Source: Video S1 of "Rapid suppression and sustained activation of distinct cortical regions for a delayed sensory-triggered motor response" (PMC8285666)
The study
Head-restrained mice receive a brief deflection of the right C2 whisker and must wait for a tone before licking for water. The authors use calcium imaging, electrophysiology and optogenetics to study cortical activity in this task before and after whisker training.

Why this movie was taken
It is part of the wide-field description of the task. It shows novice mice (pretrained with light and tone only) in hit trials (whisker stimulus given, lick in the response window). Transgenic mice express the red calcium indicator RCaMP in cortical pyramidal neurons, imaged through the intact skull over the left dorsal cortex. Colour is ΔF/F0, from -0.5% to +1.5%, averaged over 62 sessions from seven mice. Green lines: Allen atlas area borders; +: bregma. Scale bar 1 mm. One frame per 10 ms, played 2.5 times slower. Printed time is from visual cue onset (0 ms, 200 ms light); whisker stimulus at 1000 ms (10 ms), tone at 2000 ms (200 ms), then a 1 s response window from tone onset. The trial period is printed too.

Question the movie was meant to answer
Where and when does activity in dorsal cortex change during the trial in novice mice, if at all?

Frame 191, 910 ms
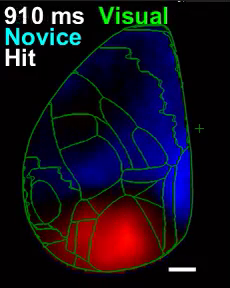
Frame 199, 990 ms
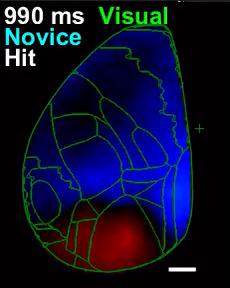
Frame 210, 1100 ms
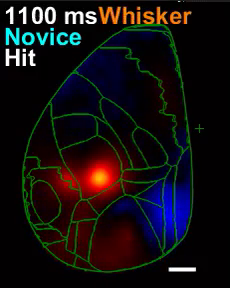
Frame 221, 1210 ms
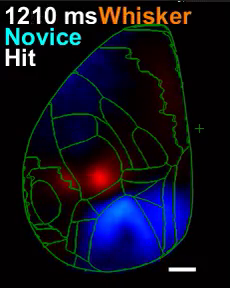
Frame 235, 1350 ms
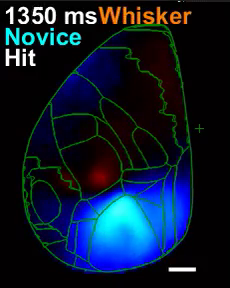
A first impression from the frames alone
The fall of V1 seems to pause at the whisker deflection, then resume fastest in anterior V1. Seen in frames: V1's core drops clearly from 890 to 990 ms, looks only slightly dimmer at 1070 and 1100 ms, and then collapses by 1170 ms. By then anterior V1 has become strongly negative in an arch around the core. My earlier note said only that V1 keeps fading, so the pause was missed. Inference: the deflection may add weak, short excitation to V1 (or the global lift near 1000-1100 ms may do so), followed by cross-modal suppression entering from the side facing barrel cortex. A smooth vascular decline alone would not be expected to stall and restart within about 100 ms of a stimulus. Earlier work already reports barrel-driven suppression biased to anterior V1; the biphasic timing would be the new part. Caution: values are judged from a colour map, and anterior V1 was negative before the deflection.

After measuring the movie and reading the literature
Visual cortex's fading signal briefly stalls at touch
The fading light response in mouse visual cortex does stall for about 50 ms when a whisker is flicked, but in untrained mice the fall that follows is no faster than before, and visual cortex also goes negative when no whisker is touched, so this movie does not show touch suppressing vision.

A flash drives visual cortex; its calcium signal then falls for over a second into a negative trough. A whisker is flicked during that fall. The reader saw the fall pause at the flick, then collapse fastest in anterior V1, and proposed excitation followed by touch-driven suppression.

The decisive test, the same slope in no-whisker trials from 1000 to 1200 ms, could not be run: the paper prints only two such frames in that period. 

The pause is real. In novice hits anterior V1 falls at 2.8 %/s, is flat from 1030 to 1070 ms, then falls at 2.3 %/s. The slope change exceeds all 15 earlier windows in 6 of 7 regions in this movie, and in 6, 2 and 7 of 7 in Expert hit, Novice miss and Expert miss; in anterior V1 and RL it does so in 4 of 4 movies. It is not a colour effect at zero, because it also occurs at positive values. 

The faster restart is not there in novice hits: 0 of 7 regions exceed their steepest earlier fall. Anterior V1 and RL do fall faster than the core after the pause. The collapse looks dramatic partly because negative values are drawn about three times more strongly. Against my reading, Expert hits do restart faster, in 6 of 7 regions, and Expert misses in 2 of 7.

The negative phase does not need touch. In novice correct-rejection trials V1 at 1250 ms is as negative or more so, with the same brighter anterior part around a weaker core. The authors report negative intrinsic signals in visual cortex about 1 s after the light, also in tdTomato mice, although subtraction does not remove the whole trough in expert correct rejections.

The pause is best read as a positive whisker signal added to that fall. The lift peaks at the barrel hotspot and shrinks smoothly towards V1; recorded Vis units show no whisker-evoked rise and few are whisker-modulated, but the probes lie behind the arch. Whether the lift is scattered light, axons or a weak neural response is untested. I label the biphasic reading an artefact of adding two overlapping signals; that is inference, about 75% likely, and it covers novice hits only. 

Barrel-driven suppression of anterior V1 is known (PMC11003985) and may exist here, but this movie does not show it. What is left is a short stall without a known cause, and a lead in expert hits. Interest is low.

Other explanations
A. Weak excitation, then cross-modal suppression of V1 (the reader's). For: barrel-to-V1 axons give EPSCs then delayed IPSCs and suppression is anterior-biased; Expert hit restart steeper in 6 of 7 ROIs; faint negative Vis firing in novices. Against: similar or deeper trough without whisker; Novice hit restart steeper than any earlier slope in 0 of 7; no positive Vis spiking; no obvious Hit-vs-CR selectivity in novice Vis at the whisker. The Vis probes lie behind the arch, so anterior V1 was not tested electrically. About 15% for novices.
B. Whisker-locked hemodynamic signal. Against: the 10-ms stimulus gave no detectable change in tdTomato mice (n=3) and the lift starts within 20-40 ms. About 2%.
C. Colour-map or compression artefact. Against: the pause is seen at positive values too. It explains part of the 'collapse' look only. About 3%.
D. Natural slowing of the light response, unrelated to the whisker. Could explain the weak ROIs (PM, most of Novice miss), but not anterior V1 and RL, where the change exceeds all earlier windows in 4 of 4 movies. About 5%.

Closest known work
PMC8285666 (source; passages and figures opened): same data; prints the no-whisker and tdTomato controls; does not describe the stall.
PMC11003985 (opened in passages; nearest independent result): whisker stimulation suppresses visual responses in anterior VISp via barrel-cortex feedforward inhibition. Same: direction and anterior bias; EPSC before IPSC in slices. Differs: concurrent visual drive, pole contact or air puffs on many whiskers, muscimol control; here one whisker, 1 s after a flash, and a negative V1 also without whisker. 
PMC12436497 (passages): wide-field calcium shows whisker responses in anterior RL and little in V1; fits a lift stronger near RL. No falling visual response there.
PMC7142160 (passages): RL, PM, RD suppressed early in whisker-task trials; no V1 stall in the passages read.
PMC12119086 and PMC8225818 (openings only): hemodynamic contamination is well recognised in wide-field imaging; whiskers suppress sound responses in A1.
Left as new: only the description of a roughly 50-ms stall, without a mechanism.

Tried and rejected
Faster restart in novices: 0 of 7 ROIs in Novice hit and 0 of 7 in Novice miss exceed the steepest earlier slope. Zero-crossing colour artefact for the pause: rejected. Suppression below a linear extrapolation in V1 up to 1200 ms: none seen, but that baseline is biased against finding it. My first barrel ROI missed the C2 hotspot and the RSP ROI fell on masked or edge pixels; at the relocated hotspot (99,177) the lift measure finds about 0.9% (positive control). My first statement that only Expert hit had a steeper restart was too simple; the counts from a check replace it.

